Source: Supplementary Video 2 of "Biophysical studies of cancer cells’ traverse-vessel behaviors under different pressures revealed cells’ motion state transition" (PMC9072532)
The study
The authors built a microfluidic chip that traps single cancer cells at the mouths of narrow straight channels mimicking capillaries, then applied fixed low pressures for hours and followed each cell. They work mainly with the human breast cancer line MCF-7.

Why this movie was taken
It shows one typical cell, taken to be MCF-7 (the movie legend does not name the line), under a pressure difference of 100 mbar across the whole device, which the authors estimate as about 125 Pa on the trapped cell. Transmitted-light images, 40x phase objective with 1.5x zoom; no fluorescent marker. Single panel: a wide chamber on each side joined by one narrow channel, with the cell at the left mouth at the start. Channels are 40 µm long and either 7.5 × 6 or 6 × 5 µm in cross-section; which is used here is not stated. One frame every 2 min for 4 h; the printed clock reads hours:minutes. No scale bar.

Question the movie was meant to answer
How does a single cell's position and shape in the channel change over time under this constant pressure?

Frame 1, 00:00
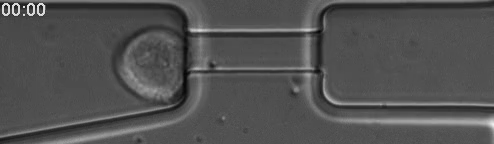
The system is a single breast cancer cell, taken to be MCF-7, held by flow at the mouth of a capillary-sized channel, much as a circulating tumour cell can lodge at the entrance to a narrow vessel. Three parts should govern its behaviour: the plasma membrane with its contractile actomyosin cortex, the viscous, filament-filled cytoplasm, and the nucleus, usually the stiffest and bulkiest organelle. In other suspended cells, cortical tension resists aspiration until the pressure exceeds a threshold set by that tension and the opening size. About 125 Pa is probably near that range, so the cell might hold, creep in passively, or actively remodel its cortex and contract or protrude over the hours.

At this moment the cell is lodged but has not entered. Its free side keeps the smooth, rounded outline expected of a cortex under tension, while its front lies flat against the wall around the opening. It is roughly twice the channel's width, so entry demands large deformation. That makes it about 20 µm across by the 40 µm channel length but only about 15 µm by the stated width, so micrometre values taken from the length may be a third too large. No tongue of cytoplasm is evident in the channel, and no blebs are visible. The smoother interior inside a granular rim is probably the nucleus, though without a label this is uncertain.

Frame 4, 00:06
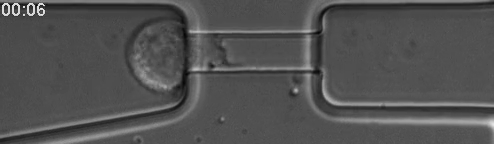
The cell has yielded to the constant pressure and sent a tongue of cytoplasm into the channel, so the load must exceed whatever threshold its cortical tension set at this opening. Entry is fast and then slows: the tongue fills about a fifth of the channel by 00:02 and just under a third by 00:06, while the rear advances in ever smaller steps and the body settles more squarely over the mouth. Aspirated leukocytes show a rapid first entry followed by slower viscous flow, but the rapid phase ends within about a second [PMC10225623]. The slowing over minutes seen here is therefore more likely viscous flow, cortical resistance or wall contact than elastic stretch alone.

Most of the body remains outside with a rounded rear, and its bulk, probably including the nucleus, may be slowing entry. The tongue's front is ragged rather than a smooth cap, and by 00:06 a thin projection already runs about 4 µm ahead of it along one wall. Small blebs or uneven wall contact could make a ragged front, but a thin wall-following process hints at early protrusion beside the passive aspiration.

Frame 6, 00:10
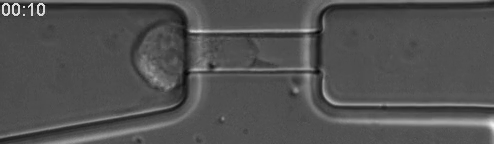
The cell is now extending into the channel faster. The main front of its tongue moves from just under a third of the channel at 00:06 to about two-fifths at 00:08 and about half at 00:10, while its rear advances only about 2 µm. Steadily slowing creep therefore no longer suffices: under constant load, something in the cell has yielded or begun to push.

The new leading part is clear and granule-poor, whereas organelle-rich cytoplasm lags near the mouth. Such a clear zone could be a pressure-inflated bleb, where membrane has parted from cortex, or a thin actin-rich lamella. The projection along one wall lengthens to nearly 60% of the channel at 00:08 and just over two-thirds at 00:10, staying 6–8 µm ahead of the main front. A process that leads the whole advance favours wall-guided protrusion, though fluid drag on membrane could also draw it out.

The body outside shrinks slightly and its rear becomes more conical, consistent with contents draining forward. Its bulk, probably with the nucleus, remains outside.

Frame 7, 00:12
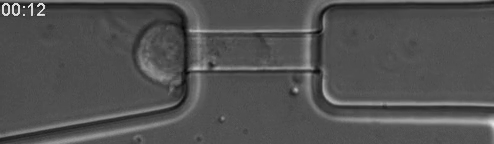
The cell keeps extending into the channel while the part outside rounds up and sends its first thin strands upstream. The tongue's front advances from about half to about three-fifths of the channel, a little slower than in the previous two minutes, while the rear moves in only about 1 µm. The tapering projection along one wall is no longer visible. The broad front still lies 2–3 µm short of where its tip was, so at least its end was withdrawn, which suggests a short-lived protrusion more than a stable, anchored extension. The leading zone remains clear and granule-poor.

The conical rear was transient too. The body's lower bulge has gone, leaving a smoother, smaller dome, as cortical tension or actomyosin contraction could produce, and a small pointed tag beside the mouth may be a retraction fibre.

On the other flank several faint strands now reach about 10 µm upstream from the rear. Flow presses toward the channel, so it should not carry them that way. They are probably the cell's own filopodia or a thin lamella, although they lie out of focus. The presumed nucleus still appears to be outside.

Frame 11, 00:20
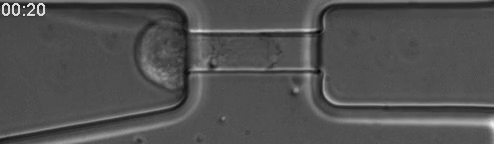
The cell's entry nearly stalls while it spreads a thin strip upstream along the upper wall. The tongue's front stays at just under three-fifths of the channel until 00:18, then gains only 2–3 µm by 00:20, while the rear barely moves. With nominally constant pressure, resistance has probably caught up with it: cortical tension, wall friction, or the presumed nucleus, whose smooth region still lies outside.

The faint strands on the upper flank lengthen first. By 00:14 they reach roughly 20 µm upstream of the cell, and by 00:18 they have become one continuous strip along that wall, joined to the flank. Extension against the push, starting beside the cell and then reaching farther away, fits fast filopodial or lamellar protrusion and new wall attachment, and it cannot be flattening by pressure.

The tongue's leading edge changes from a fairly straight front spanning the channel at 00:14 to a ragged, lobed one at 00:20. Local ruffling, small blebs or patchy wall adhesion could do this. The cell also loses the pointed tag, and its lower flank broadens into a wedge beside the mouth.

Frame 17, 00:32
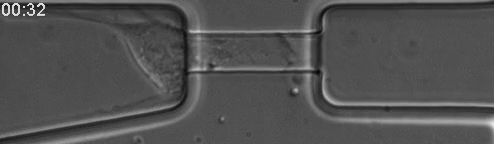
The cell body now follows its thin upstream strip, spreading along both chamber walls while its front creeps down the channel, so it is no longer just a passively aspirated body. Between 00:24 and 00:28 its upper rear is drawn out into the strip already lying on the upper wall. By 00:30–00:32 its opposite flank also extends to a point beside the mouth, and from there a thin sheet runs some 15–20 µm up the sloping wall. Pressure pushes the cell toward the channel, so spreading the other way on both walls is most likely actin-driven protrusion with new wall attachments.

The rounded dome becomes a flatter wedge with a nearly straight free edge. Such edges in other spread cells often hold actomyosin bundles under tension between adhesions, and that is probably the case here.

The front advances only from about two-thirds to about three-quarters of the channel, while granular cytoplasm moves further in behind it. Rear anchorage may now resist entry. A faint round outline, probably the nucleus, remains outside.

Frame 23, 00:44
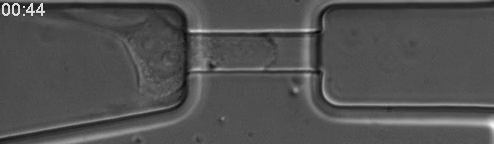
The cell has reversed direction and is drawing its tongue back out of the channel while it spreads further upstream. Its front holds near three-quarters of the channel until about 00:36, then retreats steadily to just under two-thirds by 00:44, a loss of about 4 µm, and becomes more rounded. Meanwhile the lower end of its free edge moves several micrometres upstream, the body outside enlarges, and the long extension along the opposite wall persists.

With pressure nominally constant, passive creep cannot explain a retreat. Actomyosin contraction pulling against upstream adhesions is the likeliest cause, and the now concave free edge fits a cortex under tension between anchored points. A drop in the pressure actually acting on the cell cannot be excluded, but it would not by itself explain the directed spreading.

The large smooth outline now contains distinct rounded spots, probably nucleoli, which strengthens its identification as the nucleus. It remains outside, so only cytoplasm appears to have entered and is now partly withdrawing.

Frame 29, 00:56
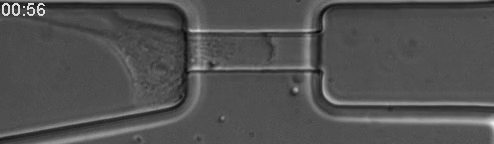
The cell ends its retreat and begins to hold itself across the mouth, balancing the pressure with its anchorage while it keeps spreading upstream. The tongue's front slips back another 1–2 µm, to about 60% of the channel at 00:48–00:50, and then creeps forward by less than 1 µm. Within the tongue, granular cytoplasm pulls back toward the mouth and leaves a wider clear zone behind a thin, irregular front. An actin-rich lamella that excludes organelles would look like this, and a simple pressure-inflated bleb is less likely to persist so long with such an edge.

Outside, the free edge moves upstream by about 2 µm and its lower end reaches the sloping wall. On the opposite flank, the cell's wall contact shifts upstream and its margin straightens from there to the mouth, as expected of a border under tension between anchors. Faint streaks converging on the opening may be stress fibres. The presumed nucleolus nearer the mouth moves 3–4 µm by 00:50, partly sideways and partly away from the channel, so the nucleus is turning or being displaced but is not being drawn in.

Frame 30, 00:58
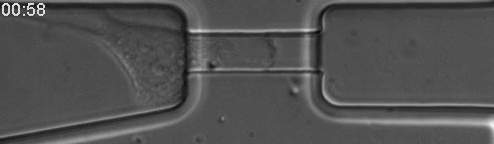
The cell is still holding its position across the mouth, with upstream anchorage apparently balancing the pressure. The tongue's front stays just under two-thirds of the way along the channel, moving forward by well under 1 µm. The front margin and the granules behind it look fainter, but a slight focus change could account for that, so I would not read it as thinning or further withdrawal of cytoplasm.

Outside, the free edge straightens. Its middle and upper part moves about 2 µm upstream toward the long wall extension, while its lower end stays put or slips back about 1 µm. This would fit continued spreading along the upper anchor, with tension redistributed along the edge. The granular body with the presumed nucleus remains outside the channel, so there is no sign that nuclear entry has begun.

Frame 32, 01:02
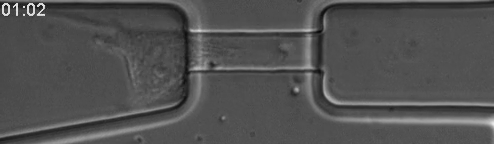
The cell is losing part of its upstream hold and moving into the channel faster. Its main front advances about 3 µm, from just under two-thirds to just over 70% of the channel, in two similar steps, and a lobed, ragged tip reaches about three-quarters by 01:02.

Outside, the upper part of the free edge draws in by several micrometres while its lower end hardly moves. A ragged projection appears at the upper rear by 01:00, then shortens toward the body by 01:02. This is probably an extension that detached and is recoiling, although a brief ruffle is possible. A faint strand still runs upstream along the wall, so release looks partial.

The coincidence of release and quicker entry is consistent with rear anchorage acting as a brake. It does not prove it, because the front had been creeping forward slowly for some minutes before the projection appeared. Lengthwise streaks just inside the mouth could be aligned actin bundles or cytoplasm drawn forward under tension. The presumed nucleus stays outside, so the advance involves cytoplasm and membrane.

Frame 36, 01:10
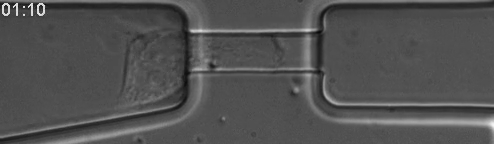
The cell pulls in its upper upstream extension and at the same time sends out a new one along the opposite, sloping wall. The strand on the upper wall shortens from its far end by roughly 20 µm, fastest between 01:02 and 01:04, and is gone by 01:10; the ragged projection beside it has merged into the body by about 01:06. Continued loss over several frames fits retraction after detachment better than a single elastic snap, and some of the membrane was probably reabsorbed.

Meanwhile a thin strip grows up the sloping wall from the lower flank. It starts as a ruffled patch at 01:04 and lies some 20–25 µm ahead of the body by 01:10, which probably marks the next anchor. The lower end of the free edge follows by about 3–4 µm, and the edge goes from slanted and concave to nearly straight. The lower flank also draws away from the chamber corner, as a contractile border between adhesions would.

The front stays near 70% of the channel, slipping back perhaps 1 µm. The upper anchor therefore cannot be the only brake; the new lower attachment, wall friction or the nucleus, whose nucleoli remain outside, probably share the load.

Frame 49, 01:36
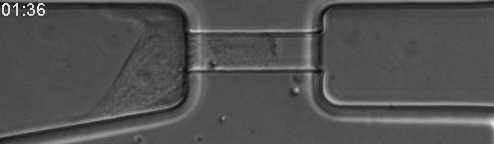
The cell is re-anchoring against the flow: its body moves up the sloping wall behind the thin strip, and its nucleus probably moves back with it. The upper corner of its free edge gives way by 01:14. The lower end of the body extends by roughly 6–8 µm, mostly before 01:24, tilting the edge into a long diagonal that straightens, as a tensioned border between anchors would. The thin strip ahead, 25 µm or more long at first, then retracts: its far end beads and draws in from about 01:26 and has merged with the body by 01:34. The probe went out before the body followed, and only the near part of it was kept.

The clearest presumed nucleolus shifts about 3 µm away from the channel by 01:24–01:26, then stays put. Contractile or cytoskeletal pulling toward the new lower attachment could move the nucleus this way, although rotation could contribute.

From about 01:28 the cell spreads into the lower corner it had vacated, and faint material also reaches the upper wall by 01:36. Its withdrawal from both was therefore temporary.

The tongue holds near two-thirds of the channel, its front straightening and slipping back by 1–2 µm. Renewed adhesion probably balances the pressure.

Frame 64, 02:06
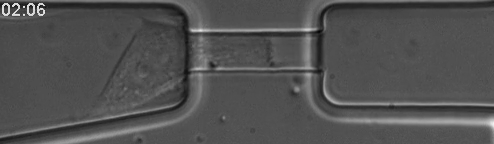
The cell keeps its tongue at a standoff with the pressure while its body contracts and spreads in cycles. The front stays just over 60% of the way along the channel for the whole half hour, perhaps slipping back about 1 µm. Granular cytoplasm draws back from it by 01:46, leaving a clear zone, then largely refills it by 02:06 as lengthwise streaks. Contents therefore move within a tongue that hardly changes length.

Outside, the lower flank pulls out of the corner by 01:44–01:46, respreads by 01:52, then withdraws again from about 02:00 to a straight border running to the mouth. The clearest nucleolus shifts 1–2 µm away from this flank during each withdrawal and partly returns between them. This suggests that contraction there, probably actomyosin-driven, moves the nucleus too.

By 01:52 the cell also leaves the upper corner, and its free edge moves upstream by roughly 2 µm. The lower upstream anchor holds, and the nucleus stays outside.

Far upstream, a separate body, probably a second adherent cell, comes into view on the upper wall at about 01:44–01:46 and settles there, more than 20 µm from this cell and not touching it.

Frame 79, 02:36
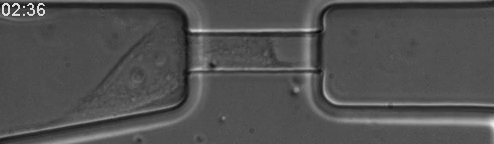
The cell is shifting its hold further upstream along the sloping wall, and its nucleus follows, while the tongue makes almost no net progress. A thin ruffling strip goes first, its dense part moving up that wall to about 10–15 µm ahead of the body by 02:14. The upper flank lets go: its flap fades by 02:16, and the upper end of the free edge then draws toward the mouth. The lower end creeps roughly 7 µm upstream, turning the body into a low wedge with a long, nearly straight margin. The clearest nucleolus moves about 2 µm toward this anchor, mostly after 02:16, and a second becomes distinct, so the nucleus is probably being pulled by cytoskeletal tension, although rotation could contribute.

The lower flank respreads into the corner by 02:12, then loosens again after about 02:26, continuing its cycles.

Inside, the main front stays just over 60% along the channel. A thin foot appears along one wall at 02:20, has gone at 02:24, and re-forms by 02:28, when it briefly reaches about 8–10 µm ahead before settling at about 5–7 µm. On-and-off growth guided by one wall favours a protruding lamella over uniform aspiration, though flow could help extend it.

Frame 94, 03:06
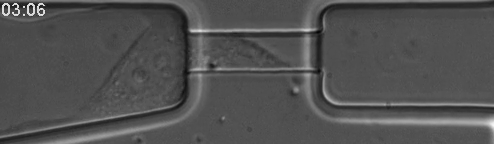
The cell is pulling one side of its tongue back toward the mouth while holding on along the opposite channel wall. Its contact with the first wall retreats by 8–10 µm between 02:38 and 02:50 and then stays there, while the tip of the foot remains near 75–80% of the channel. The front changes from blunt to convex to a nearly straight diagonal, as contractile cortex strung between unequal wall attachments would. Uniform aspiration cannot produce this. A brief ragged tip at 02:56 suggests ruffling, so the foot looks active but makes no net gain.

Outside, the cell fills the lower corner again by 02:46 and briefly extends a flap to the upper wall. The lower end of its free edge slips about 2–4 µm toward the mouth, partly reversing the earlier upstream shift. It is not simply letting go: from about 02:50 a thin strip ahead of it thickens and ruffles up the sloping wall, reaching well upstream by 03:04, so this is more likely new protrusion than retraction fibres. The clearest nucleolus wanders but moves only about 1 µm in all, so nuclear position is loosely tied to that anchor.

Farther upstream, the second body on the upper wall sends a thin front along the wall toward this cell.

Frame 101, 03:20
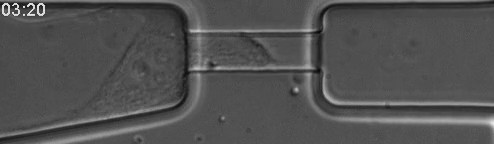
The cell swaps its grip within the channel: the foot lets go while the opposite side of the tongue jumps forward. The foot holds near 75–80% of the channel until 03:12, then retracts about 5 µm, mostly by 03:16. Contact with the opposite wall advances about 4 µm between 03:12 and 03:14, in a single step, turning the shallow diagonal front into a steeper, convex one. This coupled exchange fits loss of one adhesion followed by redistribution of cortical tension and cytoplasm. It is not a lasting gain, since the convex front slips back 1–2 µm by 03:20. Lengthwise streaks sharpen in the tongue, possibly actin bundles under load.

Outside, the upper end of the free edge draws several micrometres toward the mouth by 03:12, then moves back out, with faint material reaching the upper wall by 03:20. The presumed nucleoli shift together about 2 µm away from the sloping wall after 03:12, so the nucleus is probably translating as the cell respreads. It comes no closer to the mouth.

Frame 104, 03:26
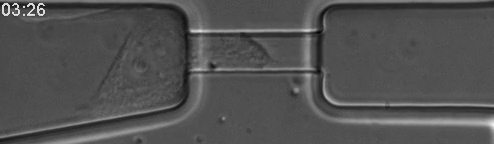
The cell is loosening its hold on the sloping wall again and shifting its free border toward the opposite flank, without passing any more of itself into the channel. The lower end of the free edge draws in by roughly 3 µm, most clearly between 03:24 and 03:26, leaving a faint tag of material upstream that is probably a retraction fibre or thin residual lamella. Meanwhile the upper part moves about 2 µm upstream, continuing the respreading seen at 03:20. The edge therefore becomes steeper and nearly straight, as an actomyosin-tensioned border would when its end attachments shift.

The tongue keeps its convex, diagonal front, with the tip still just under two-thirds along the channel, so partial loss of the lower anchor does not release it. The clearest nucleolus barely moves, which again suggests that the nucleus is only loosely coupled to that attachment. Remaining adhesions, channel-wall friction and cortical tension probably share the load.

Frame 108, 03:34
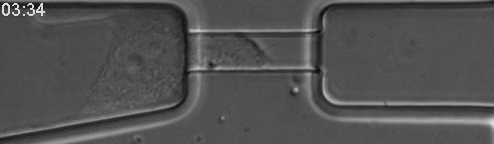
The cell is spreading upstream along its upper flank again, and there it meets the second body that has been approaching along the upper wall. That body, probably another adherent cell, was separate from this one; its thin front reaches the cell's upper edge at about 03:28–03:32, while its rear advances about 5 µm. The material along the upper wall is therefore a neighbour arriving and not this cell's own attachment.

The upper part of the free edge moves several micrometres outward in total. The edge is still fairly straight and sharp until 03:32 and looks irregular only in the last frame, where softer focus contributes, so I would not yet read it as lost tension. Lamellar protrusion explains the outward movement best. The lower end slips no further and may regain 1–2 µm, so its withdrawal at 03:26 was brief. The clearest nucleolus drifts 1–2 µm upstream and toward the upper wall, suggesting the nucleus moves or turns with this respreading.

In the channel, the diagonal front slips back by about 1 µm along most of its width, while its thin tip stays at 60–65%. Spreading outside goes with a slight loss, not a gain, inside.

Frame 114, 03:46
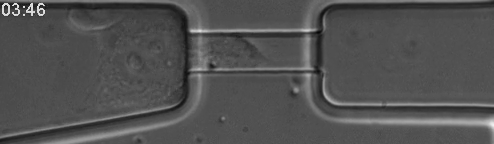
The cell keeps spreading upstream while its new neighbour on the upper wall lets go behind and bunches up against it. The neighbour's rear end moves about 8–9 µm downstream, fastest between 03:38 and 03:42, while its front stays against this cell's upper flank, and its thin profile thickens into a smooth, rounded lobe. Rear release with rounding fits a detached trailing edge gathered in by cortical tension, probably helped by flow. It started as a separate body, so it is not this cell shedding its farthest hold.

The upper part of this cell's free border moves several micrometres upstream and the edge becomes steeper. The border is taut and sharp at 03:36, fades by 03:40, and stays irregular from 03:42, as lamellar protrusion replacing an actomyosin-tensioned edge could produce. Contact with the neighbour may contribute, but nothing here tests that.

The presumed nucleoli move about 1 µm at most. The tongue's diagonal front draws back a further 1–2 µm along its whole width, so the balance is tilting slowly toward withdrawal.

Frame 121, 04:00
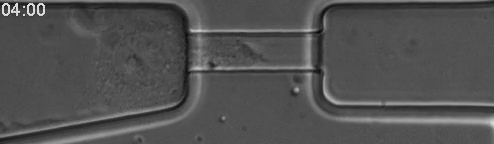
The cell ends the four hours still braced across the mouth but with its tongue shrinking, so constant pressure has not kept what it first drew in. Only a thin tip stays near 60% of the channel. The front behind it draws back another 1–2 µm, leaving the middle of the tongue at just under half of the channel and the side along the first wall at under two-fifths. Since the exchange of grip at 03:14 this slow withdrawal amounts to roughly 5–6 µm. Nominally constant pressure cannot pull a tongue back, so contraction or redistribution of cytoplasm toward the spread body is likely, unless the pressure actually acting on the cell has fallen.

The clearest nucleolus remains about 15–17 µm upstream of the mouth, so the nucleus still shows no sign of entering. Outside, the lower free border spreads slightly upstream, and from 03:48 a thin, ruffling strip runs far along the sloping wall, probably this cell's lamella, though another cell upstream is possible.

The neighbour on the upper wall keeps its place, rounded against the cell. Active adhesion and cortical tension, with wall friction and perhaps nuclear resistance, best explain why the cell resists entry.

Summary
A single cancer cell, taken to be MCF-7, is pressed against a capillary-sized opening. Its cytoplasm can flow in, but its cortex, adhesions and probably its nucleus determine how far it goes. The rounded cell (00:00) first yields, sending a tongue about halfway along the channel by 00:10, led by a thin projection along one wall, and then slowing. From 00:12 thin strands extend upstream against the push, and from about 00:24 the body follows them and spreads along both chamber walls while its tongue reaches about three-quarters of the channel (00:32). The tongue retreats to about 60% by 00:50, advances again to just over 70% by 01:04 as an upper extension withdraws, and then holds near 60–70%. Between 02:20 and 03:16 a thin foot extends along one channel wall and retracts. From 03:14 the tongue slowly shortens. Outside, attachments form and release repeatedly. The presumed nucleus moves upstream. A second body, probably another cell, enters along the upper wall at about 01:46 and touches this cell from about 03:30. By 04:00 the cell is broad and flat across the mouth.

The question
Under this constant nominal pressure, the cell's position changes in three phases: entry within about 30 minutes, then more than two and a half hours of standoff with small advances and retreats, then a slow withdrawal of 5–6 µm over the last 45 minutes that leaves mid-tongue just under halfway along and a thin tip near 60%. It never passes through. Its shape changes from a dome (00:00) to an anchored wedge (00:32), a straight-edged block (01:10), a long diagonal with an asymmetric tongue (03:06), and a broad spread body (04:00). In the paper's companion movie at 200 mbar, by contrast, a cell stays rounded behind, does not spread upstream, and leaves the channel within about 45 minutes. This movie answers the descriptive question clearly for this cell. It answers the cause only partly: retreat and upstream spreading argue against purely passive creep, but neither force, adhesion nor actual pressure is visible. One cell at each pressure cannot show how typical this is, and the late phase overlaps contact with a neighbour. The channel's length and width give different scales, so distances may be a third too large.

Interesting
First, the nucleus may be held back actively. The clearest presumed nucleolus moves from about 6 µm to about 16 µm from the mouth between 00:46 and 04:00, often as the cell re-anchors upstream. Cytoskeletal pulling could explain this, but rotation could too; confidence is low to moderate. Nuclear and actin labels, with LINC-complex disruption, would test it.

Second, the cell spreads against the flow from 00:12, with thin strips reaching 20 µm or more along the walls before the body follows. Adhesion may therefore brake entry. I am confident of the spreading, less so of the braking: the tongue was already creeping forward before the upper extension withdrew around 01:00, and it gained nothing more once that was complete. The late withdrawal as the body spreads also fits, but could reflect a pressure drop. Paxillin imaging, non-adhesive coatings, myosin inhibition and a pressure readout would help.

Third, the tongue's two sides move independently: one retreats by 02:50 while the foot holds, then they exchange roles around 03:12–03:16. This suggests local adhesions sharing load. The movement is clear, the mechanism moderately likely. Actin and adhesion reporters, or local photoablation of one contact, could test it.

